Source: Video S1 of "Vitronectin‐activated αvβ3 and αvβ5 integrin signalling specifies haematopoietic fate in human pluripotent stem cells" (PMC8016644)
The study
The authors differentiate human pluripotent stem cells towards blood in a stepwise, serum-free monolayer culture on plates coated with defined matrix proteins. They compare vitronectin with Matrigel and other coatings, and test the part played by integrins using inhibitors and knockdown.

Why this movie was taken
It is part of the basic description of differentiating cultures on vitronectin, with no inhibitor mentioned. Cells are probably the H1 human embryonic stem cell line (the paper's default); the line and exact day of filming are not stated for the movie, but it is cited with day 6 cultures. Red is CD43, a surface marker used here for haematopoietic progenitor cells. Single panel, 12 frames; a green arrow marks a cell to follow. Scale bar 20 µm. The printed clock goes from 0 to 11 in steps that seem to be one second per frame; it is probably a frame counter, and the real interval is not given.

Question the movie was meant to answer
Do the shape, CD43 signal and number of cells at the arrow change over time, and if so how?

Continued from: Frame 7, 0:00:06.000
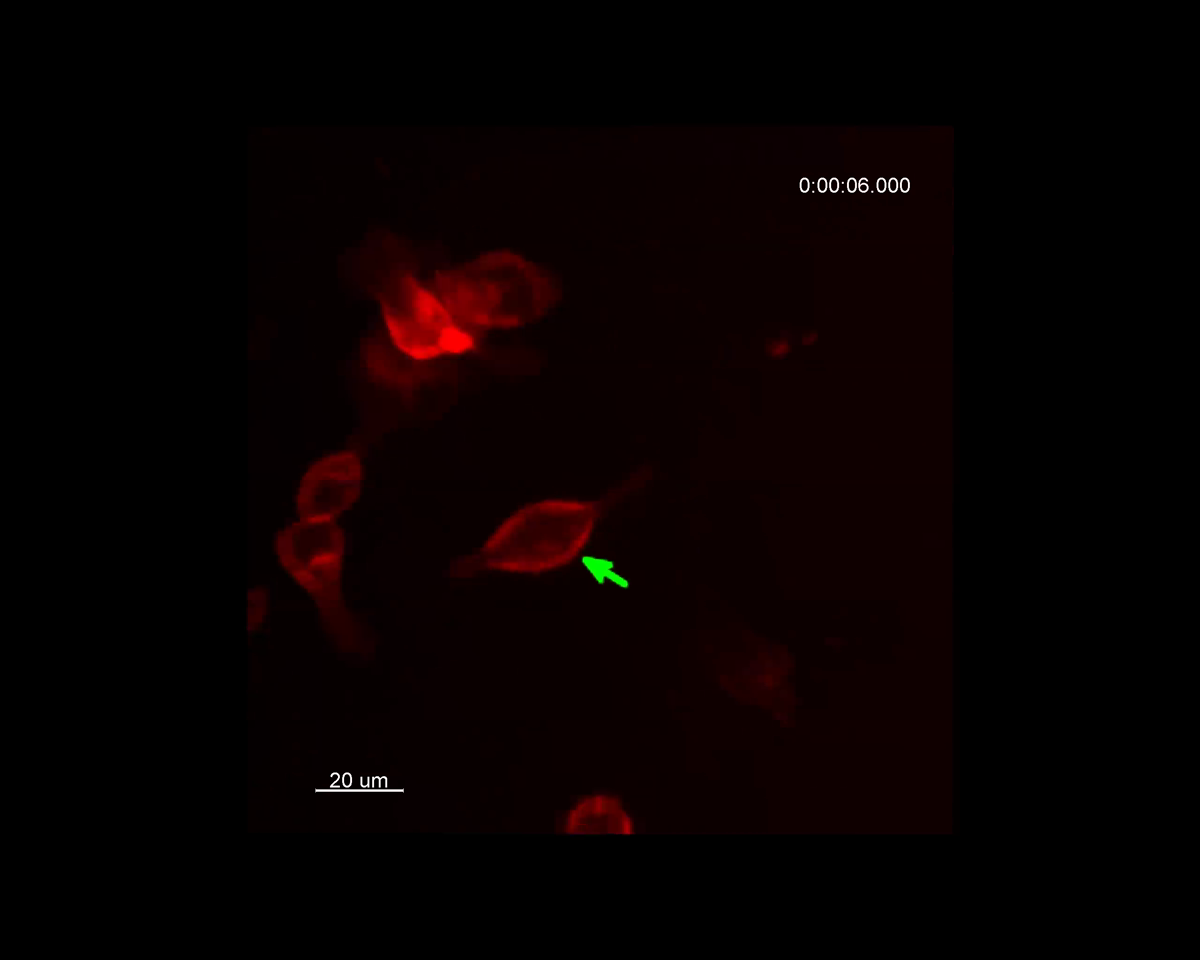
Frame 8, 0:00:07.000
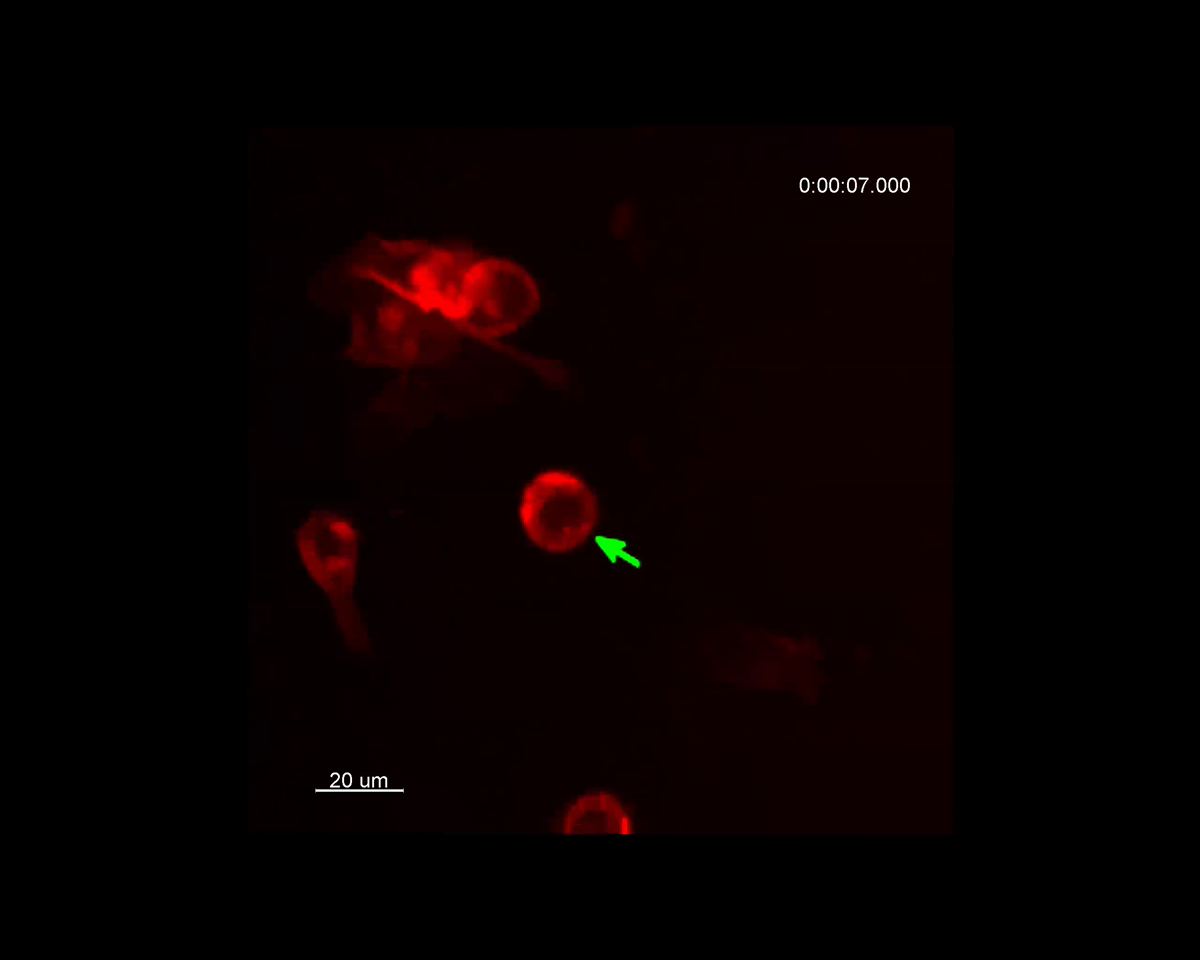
The arrowed cell has let go of its elongated, anchored form and rounded up. Both processes are gone, and the roughly 25 by 16 µm spindle is now a near-sphere 17–18 µm across, its centre displaced about 7 µm. Adhesion release and cortical actomyosin contraction would explain this, so the front retraction one frame earlier now looks like the start of rounding rather than a pause in crawling. The cell could be detaching as in the endothelial-to-haematopoietic transition, or entering mitosis; with no DNA marker or furrow, I can't tell which. It is still single.

CD43 now forms a thicker, clearly brighter rim, strongest on the side facing the cluster. Rounding gathers existing membrane into folds and changes the optical section, so new surface CD43 is possible but unproven.

In the cluster, a neighbour has also become rounder and crisper, beside a thin process about 50 µm long. The compact CD43 spot has given way to irregular patches where cells meet, weakening the case for a stable uropod-like cap.

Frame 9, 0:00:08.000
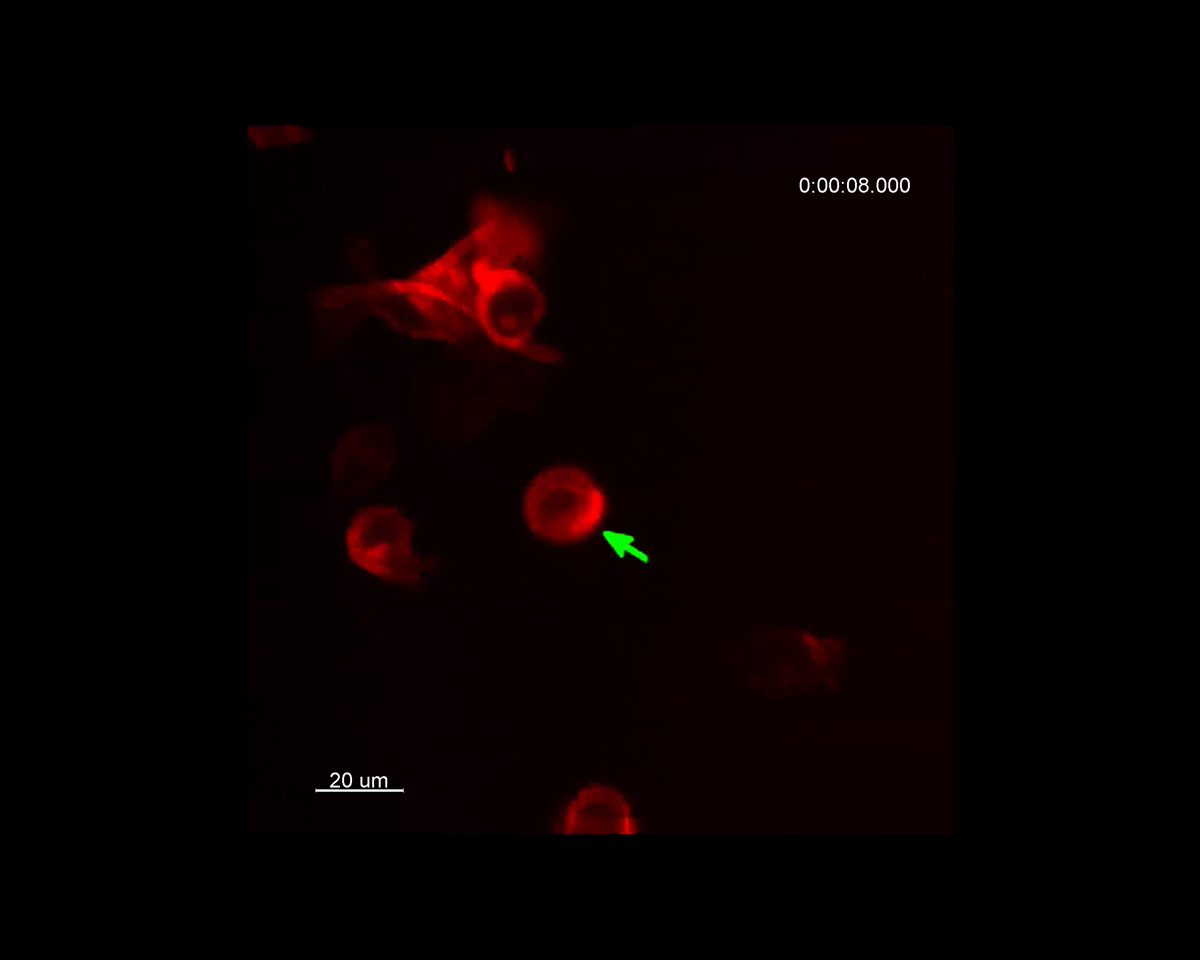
The arrowed cell remains rounded and single, so its loss of spread shape has lasted beyond one frame, though detachment and early mitosis both still fit. It is still about 18 µm across, has moved only about 2 µm, and shows no furrow or new process.

Its CD43-rich side has switched from facing the cluster to nearly the opposite side. A weakly held sphere could have rolled, carrying a membrane patch with it, or CD43 could have redistributed through the membrane by cortical flow. Either way, the enrichment is not a fixed response to the cluster. The rim overall is no brighter, giving no sign of rising CD43.

The tailed neighbour has also become rounder, apparently pulling in most of its tail as its body moved about 12 µm toward the arrowed cell. In the cluster, one cell stays round while those beside it spread into long, tapered shapes, so rounding is happening cell by cell rather than across the culture at once.

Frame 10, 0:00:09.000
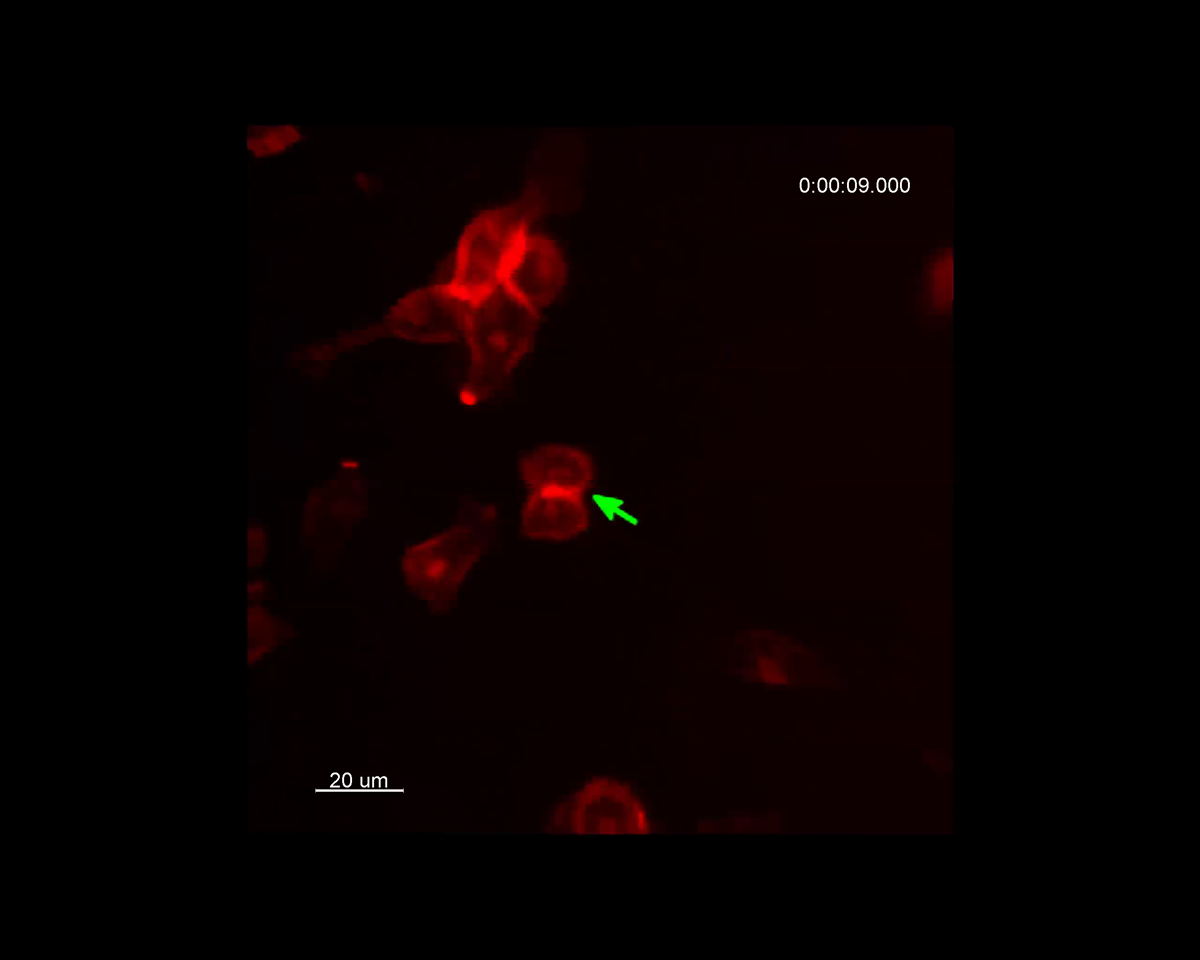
The arrowed cell has divided: the 18 µm sphere is replaced by two equal, CD43-positive halves, each about 15–16 by 11 µm, pressed together at a narrowed waist. Their combined volume roughly matches the sphere's and no neighbour was close enough to supply the second cell, so the rounding I had left open was mitotic, though it could still accompany blood commitment. An actomyosin ring probably pinched the cell in two, but I can't tell whether abscission is complete. Mitosis usually takes about an hour, which suggests frames tens of minutes apart.

The sphere's one-sided CD43 cap has gone, and CD43 is now brightest at the shared border, at least 2.5 times the outer rims. Two apposed membranes probably don't account for all of that: the two neighbours that abutted at clock 6 shared a border only about 1.3–1.5 times their rims. CD43 may therefore also be held at the furrow. ERM proteins localise CD43 to the uropod in T cells [PMC3826749] and active ezrin gathers at the furrow of other dividing cells [PMC6933522], so they are plausible anchors here. Both daughters inherit CD43, and their summed signal is no higher than the sphere's.

The tailed neighbour has re-spread, so its rounding was reversible. In the cluster, a tapered cell carries a compact CD43 spot at its tip, reviving the uropod-like cap as a possibility.

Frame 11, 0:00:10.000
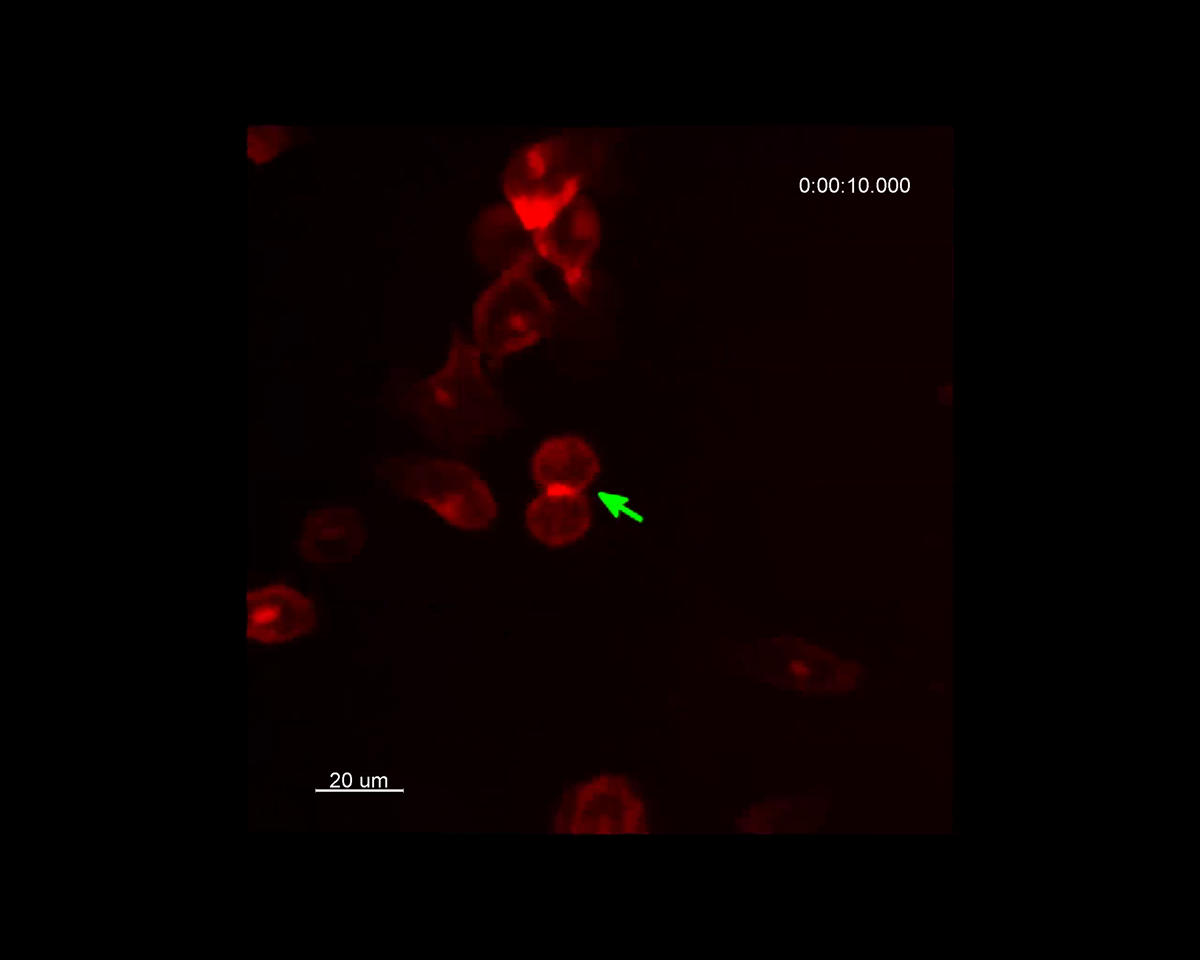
The two daughters are rounding up as separate cells while staying attached at a smaller contact. Each has gone from a flattened half to a near-sphere about 13–15 µm across, the pair has lengthened from roughly 22 to 25 µm, and the bright junction has shrunk from about 9 to 6–7 µm. Continued furrow constriction followed by cortical tension would explain this, and probably a midbody still links them, though abscission can't be seen. Neither has re-spread on vitronectin or grown a process.

CD43 stays concentrated at the junction as the contact shrinks, still at least 2.5 times the outer rims. The bright patch fills only part of a waist about 10 µm wide and lies toward one side, so local retention near the former furrow now looks likelier than two stacked membranes alone. Elsewhere both daughters carry similar CD43, now more even across the cell than rim-like, probably because the optical section changed.

The cluster has loosened, with its cells separating and one spreading thinly. Two of the cells have strong CD43 at a tapered end, one beyond obvious cell contact, which favours polarised CD43 there over overlap alone.

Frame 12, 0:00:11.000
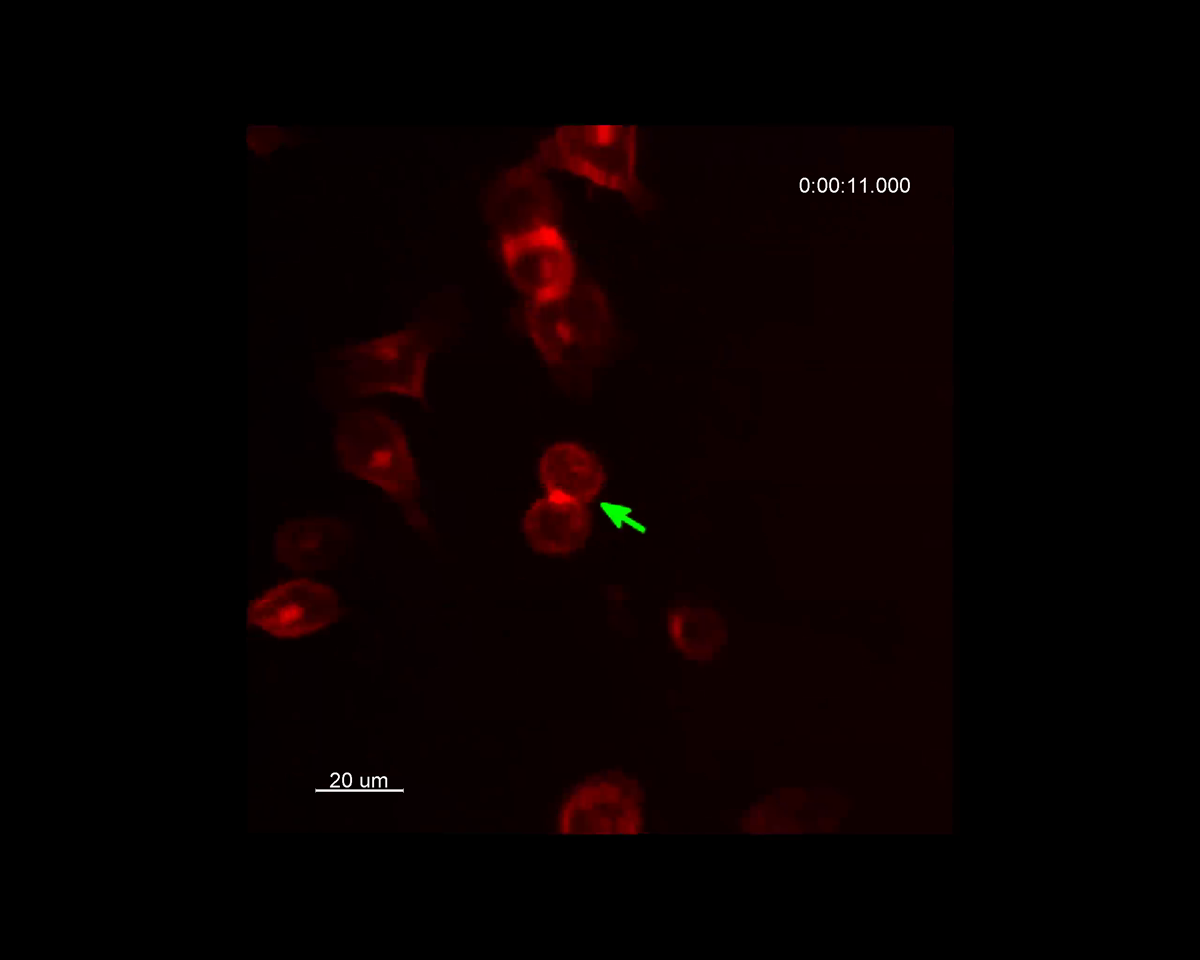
The daughters remain a rounded, attached pair, in late cytokinesis or just after it. Their centres are still about 12 µm apart, but the bright contact has barely changed, at about 5–6 µm, and has become wedge-shaped and off-centre as one daughter shifted sideways. A narrow midbody or simple adhesion could act as this hinge. Neither has re-spread, so renewed grip on vitronectin isn't visible.

CD43 remains at the contact and again outlines the lower daughter, so last frame's more even signal was probably optical. Several spread neighbours have one compact inner CD43 spot, consistent with Golgi or recycling endosomes; the daughters lack a clear one, perhaps because mitosis dispersed these compartments.

The cluster has separated further: one cell is angular and stretched, another tapered, and a rounder one has a strong CD43 crescent at its border with a dim cell, where overlap may contribute.

Overall, one already CD43-positive, crawling cell rounded and became two CD43-positive cells. Their summed CD43 signal is roughly a quarter to a third above the single cell's at clock 0, a climb that began before rounding, peaked in the sphere and eased after division. The movie shows proliferation after CD43 onset, but it can't show that this rise is new protein, and it doesn't show CD43 induction or definite detachment.

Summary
In this culture, CD43-positive cells still crawl, change shape and divide on vitronectin. From clock 0 to 5, the arrowed cell moved as a spindle between a leading process and a tail, already carrying modest, mostly peripheral CD43 that began to brighten from about 5. Actin protrusion, integrin grip and actomyosin contraction probably drove the movement, although none is labelled. At 6 its front process shortened. By 7 it had lost both processes and become a sphere about 18 µm across, with a brighter CD43 rim, and it stayed single at 8. At 9 it had become two similar halves, which rounded at 10 and remained attached at a small CD43-bright contact at 11. The rounding therefore belonged to mitosis, when adherent cells are known to dismantle integrin adhesions [PMC9106588]. Neighbours migrated, touched, separated and switched between spread and rounder shapes independently. In other studies, haemogenic endothelium rounds as it becomes blood [PMC6490701] and must re-enter the cell cycle to do so [PMC7329542]; here the cell's origin and any detachment remain unproven. The clock is probably a frame count, so durations are unknown.

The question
Largely answered for this one cell. Shape and number clearly change: the angular, spread cell (0) becomes a spindle (1–6), then a sphere (7–8), then two attached, rounded daughters (9–11). CD43 is present throughout and its signal rises. Between 1 and 6 the spindle's body became about half as bright again over the same area, while the whole cell gained about a fifth. The sphere's total reached roughly 40–50% above the start, and the two daughters together end about a quarter to a third above it. A dim, flat neighbour showed no matching climb and the background was steady, so this isn't simply a brighter image. I still can't call it increased expression: gathered membrane, a thicker or better-focused cell and more bound label could contribute, and part of the sphere's rim reaches the top of the display range. CD43 onset, endothelial origin and release from vitronectin aren't shown.

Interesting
1. CD43 concentrates at the daughters' contact (9–11), at least 2.5 times the outer rims, whereas two abutting neighbours share a border only about 1.3–1.5 times theirs (6). Two apposed membranes probably aren't enough; ERM-linked retention at the furrow is possible. Confidence is high in the signal, moderate in enrichment, low in cause. Co-imaging a neutral membrane dye and a midbody marker in three dimensions, with ERM inhibition, would separate these.

2. The CD43-rich side of the sphere switches between 7 and 8, and the cap is gone when the division plane brightens at 9. The cell may have rolled, or CD43 may have moved by cortical flow, perhaps into the furrow. Confidence is moderate in the switch, low in cause. Faster volumetric imaging with beads bound to the surface and a chromosome marker would tell.

3. Roundness alone may not mark blood commitment or mitosis. Some neighbours apparently round and re-spread without visibly dividing (the tailed cell, 8–9), and a partly visible CD43-positive cell at the edge of the field keeps a round outline from about 4 to 10 with no visible furrow. Confidence is moderate, because identities could be confused and the edge cell is cut off. Tracking cells with nuclear, VE-cadherin, CD43 and RUNX1 reporters, plus an adhesion marker, would separate reversible rounding, mitosis and endothelial-to-haematopoietic transition.

